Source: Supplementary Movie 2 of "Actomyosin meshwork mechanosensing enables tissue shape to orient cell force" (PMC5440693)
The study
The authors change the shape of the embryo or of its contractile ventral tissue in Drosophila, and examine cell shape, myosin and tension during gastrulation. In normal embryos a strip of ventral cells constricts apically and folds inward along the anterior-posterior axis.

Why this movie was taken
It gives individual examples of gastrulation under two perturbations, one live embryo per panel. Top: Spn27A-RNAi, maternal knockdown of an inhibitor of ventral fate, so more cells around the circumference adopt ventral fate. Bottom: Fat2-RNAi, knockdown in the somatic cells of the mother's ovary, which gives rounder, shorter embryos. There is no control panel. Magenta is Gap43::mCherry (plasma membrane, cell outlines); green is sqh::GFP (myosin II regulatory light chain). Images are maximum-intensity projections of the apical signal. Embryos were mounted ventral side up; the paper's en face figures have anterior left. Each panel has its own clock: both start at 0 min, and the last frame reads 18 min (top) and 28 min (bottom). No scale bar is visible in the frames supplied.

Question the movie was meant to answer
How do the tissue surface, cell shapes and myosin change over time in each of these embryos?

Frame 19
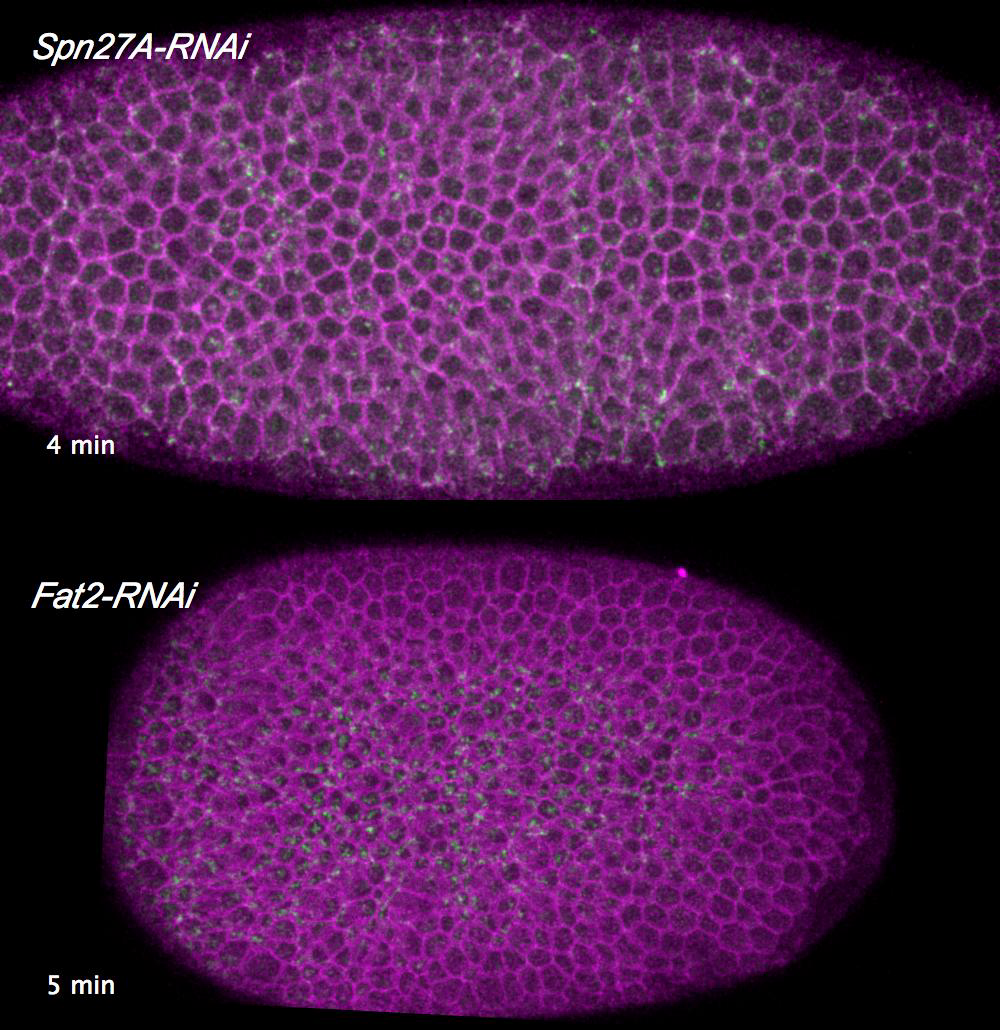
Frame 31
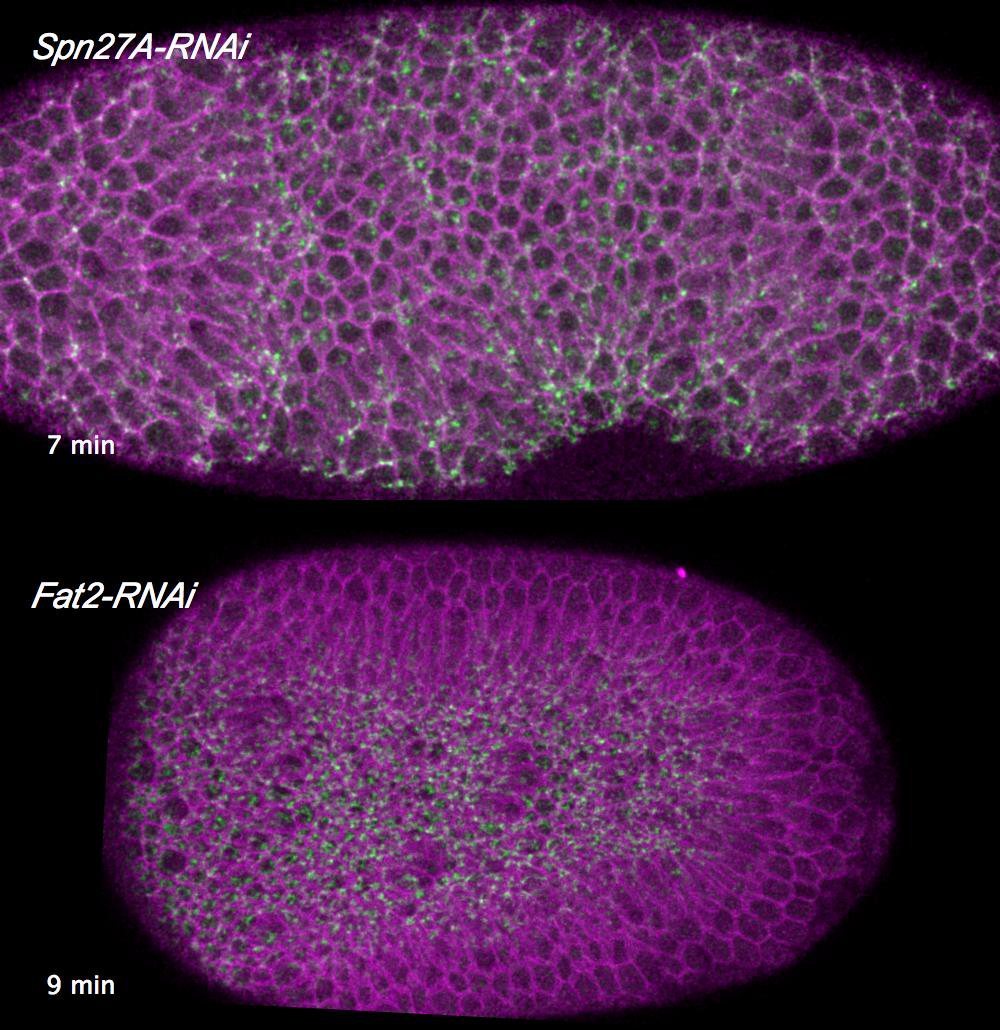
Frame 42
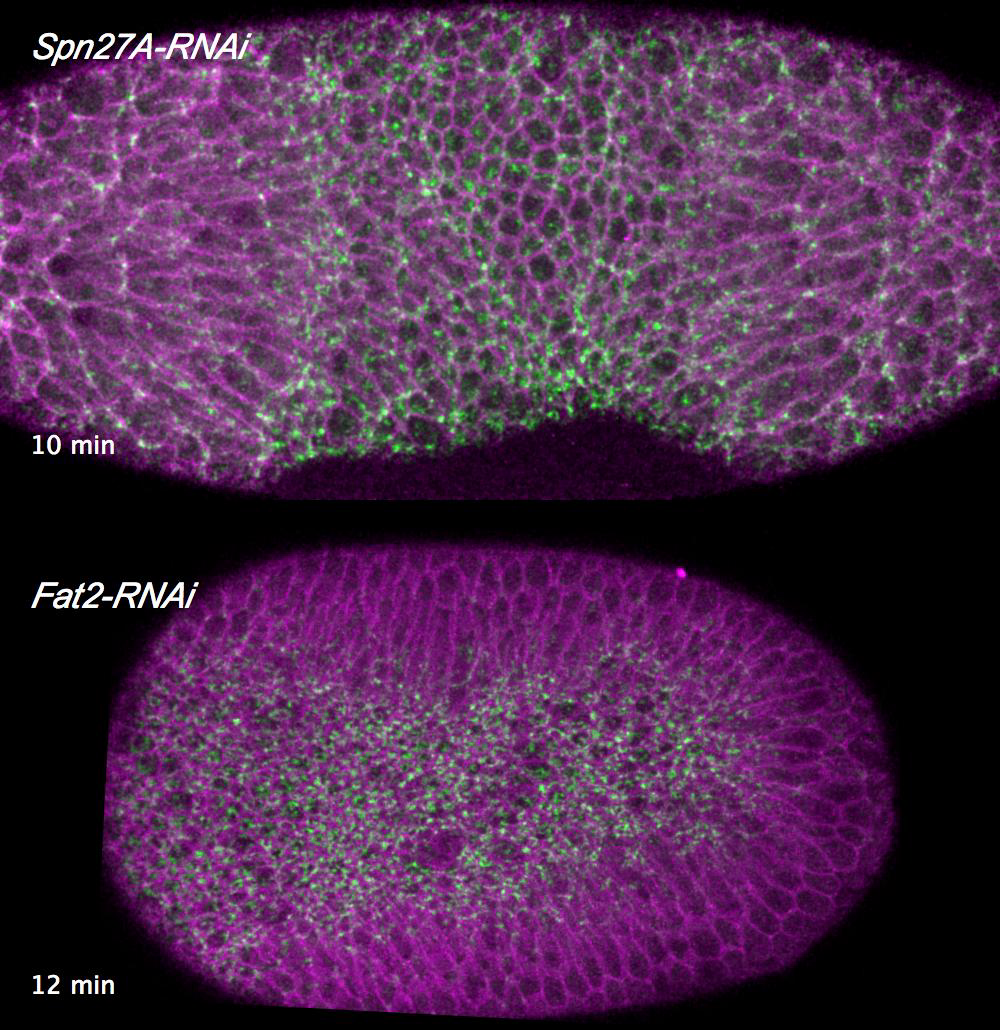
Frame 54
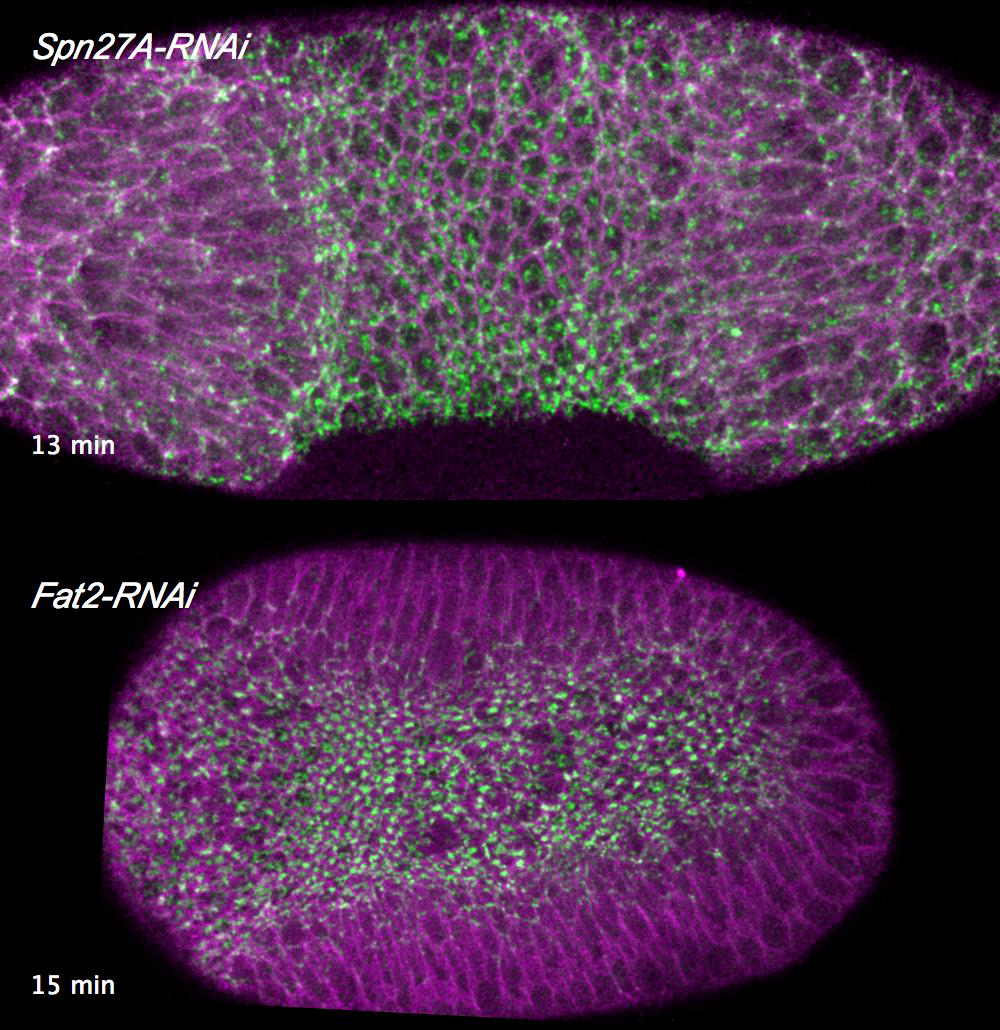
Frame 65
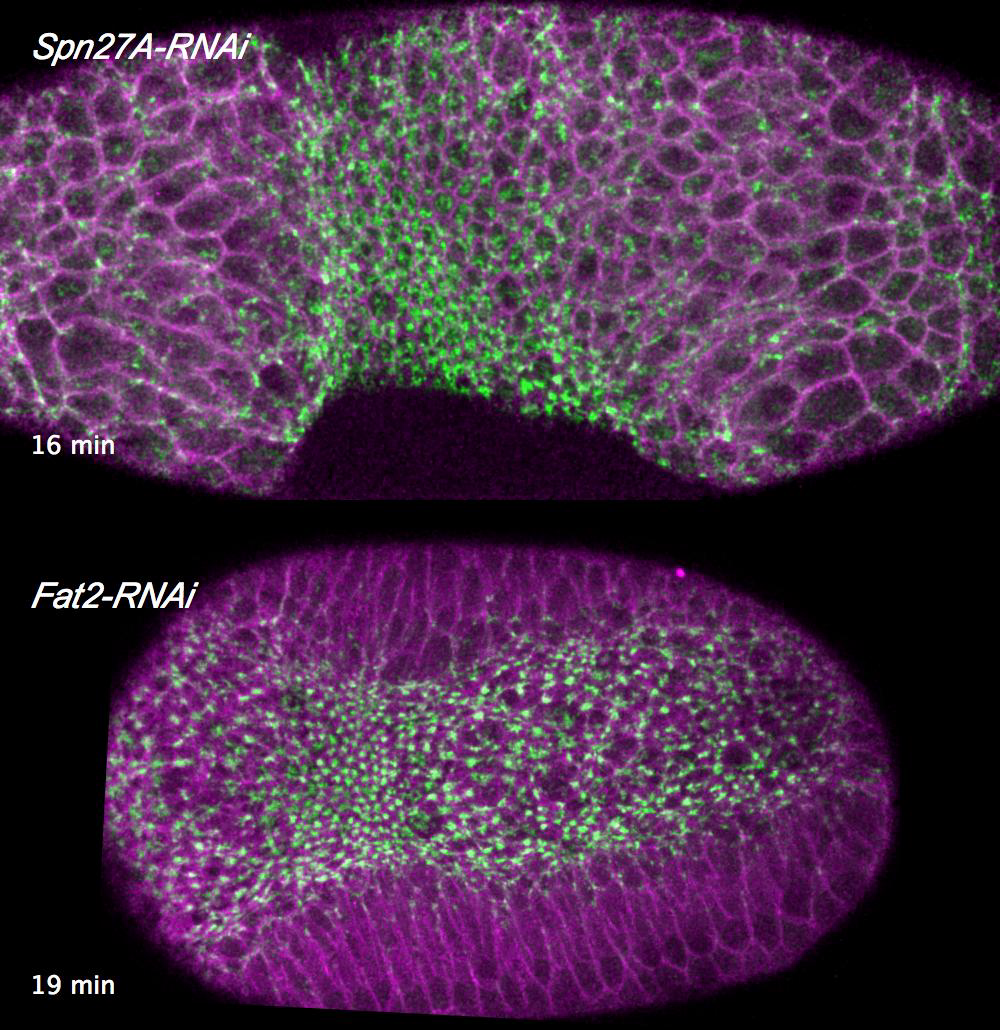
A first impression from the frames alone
Circumferential cleft grows from the flank where myosin foci were first most numerous. Seen: sqh foci are first most numerous on one flank (about 2-4 min). That flank notches at 5-6 min, the notch lengthens along the belt, and at 16-17 min the cleft runs from it to the opposite flank. Inference: a small early lead in contractility or curvature may choose both the site and the axis of the fold, like a nucleated instability rather than uniform buckling. An alternative not in the notes is that the embryo is rolled, so the early flank is the true peak of Toll activity and the ordinary centre-first order holds. The movie cannot separate these.

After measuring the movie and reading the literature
Sideways fold starts at edge, finishes elsewhere
In one partly ventralized fly embryo, the first dent formed in a side region that already held somewhat more motor-protein spots, but the deep sideways cleft later opened at a different place, where a second dent from the other side met it.

First, what counts against the idea. This is one embryo. The other testable Spn27A embryo, in Movie 1, had its densest early foci toward the anterior end but its first indentation at the other end, although that may be the midgut. No fate marker, roll angle or local perturbation is available, so cause cannot be tested.

When the contractile ventral domain of a fly embryo is widened, the fold can lose its long-axis direction. The paper says so of this movie: Spn27A-RNAi furrows sometimes form perpendicular to the a-p axis. The question is whether an early myosin lead chose site and axis.

Part of the beginning holds. In frames 7-15, six windows inside the lower flank held about 2.5 times the foci of the other 48. Foci lasting two frames kept the excess. But it was already present at low counts in frames 1-6, shrank to 1.3-1.7 after scaling to local noise, and faded as foci spread everywhere. The exact notch window was third of twelve edge windows in frames 7-12, and 21st of 54 (37th noise-scaled) when the dent appeared. This is a modest standing bias, not a sharp local trigger. The dent appeared at x about 628 near frame 19 and widened anteriorly to about x 330 by frame 42.

The end of the story differs from the first reading. The deepest point shifted about 250 px anteriorly between frames 30 and 66, while tracked tissue starting at x=600 moved less than 30 px by frame 61. A separate notch opened on the upper edge at x about 300-335, and the two closed on each other at frames 71-72 along the straight, myosin-rich anterior border of the contracted belt. In this embryo the first notch and the final fold line are different places.

My preferred reading, an inference, is an off-centre or rolled embryo, with the cleft formed later at the belt's anterior edge. Off-centre convergence of the surface agrees but could also follow from the fold or from rotation. That edge may be an a-p-patterned border, since a-p pattern is intact in these embryos; nothing here tests it. A nucleated instability is not excluded for the first notch and is poorly supported for the axis.

Transverse furrows are in the source paper. Folds that start locally and propagate, and folds placed by local Rho1 activation, are published. What remains is the sequence of events in a single embryo.

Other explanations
1. Nucleated instability: a small random lead chooses site and axis (about 12%). For: foci excess and notch overlap, foci first. Against: the excess is small after noise scaling, was present from the first frames, the notch window was not the richest at notching, the final cleft lies about 250 px away, and a second notch arose opposite.

2. A-p-patterned border (cephalic furrow/head-trunk, or front edge of the contractile domain) sets the final cleft (about 20%; compatible with the best explanation). For: a straight myosin-rich d-v line at the belt's anterior border becomes the cleft's anterior lip; a-p pattern is reported intact. An outline fit puts x 280-330 at about 32-36% of length. Against: poles cropped, outline is only a cap, no eve/btd marker.

3. Mounting contact or pre-existing shape (about 5%). Against: no outline dent at x 550-700 in frames 1-16. Contact out of view cannot be excluded.

4. Detection bias at a curved edge (about 8% that it explains the whole foci excess). For: ratio similar in frames 1-6 and reduced by noise scaling. Against: noise equals the mirror patch, persistent foci keep the excess, clusters are visible by eye in frames 14-16.

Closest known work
Nearest: PMC5440693 (source, opened): same movie, reports perpendicular furrows and cup-like indentations. Left as new: only the order of events in this one embryo (lower-side foci excess, first notch, displaced cleft, second notch meeting it).

PMC9187723 (opened by passages): the normal furrow starts deeper in mid-embryo and propagates to the poles without a myosin wave. Same: local start and propagation. Differs: wild-type, a-p furrow, no foci lead.

PMC7717907 (opened by passages): local optogenetic Rho1 activation makes ectopic furrows the size of the activated zone. Same: local contractility places a fold. Differs: imposed.

PMC8284804 (opened by passages): tension-feedback constriction chains before the normal furrow. A mechanism, not this phenotype.

PMC12527948 (opened by passages): ectopic folds at the head-trunk border in btd/eve mutants, about 20 min after gastrulation begins. Differs: genotype, timing.

PMC7054018 (opened by passages): Spn27A/Toll background only.

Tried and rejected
My earlier claim that frames 1-6 show no comparable foci excess was wrong: the ratio was already about 2.5, so it is withdrawn.
Simple flank-versus-centre counts: both edges are foci-rich; replaced by edge-matched, noise-scaled and persistence-filtered counts.
Drift carrying the first notch to the cleft: rejected by two trackers.
Cephalic furrow by outline fit: kept only as a rival.
Pixel size from cell area: unreliable, not used.
Frames 76-95 excluded as frozen. Upper edge left of x about 270 is hidden by the label.

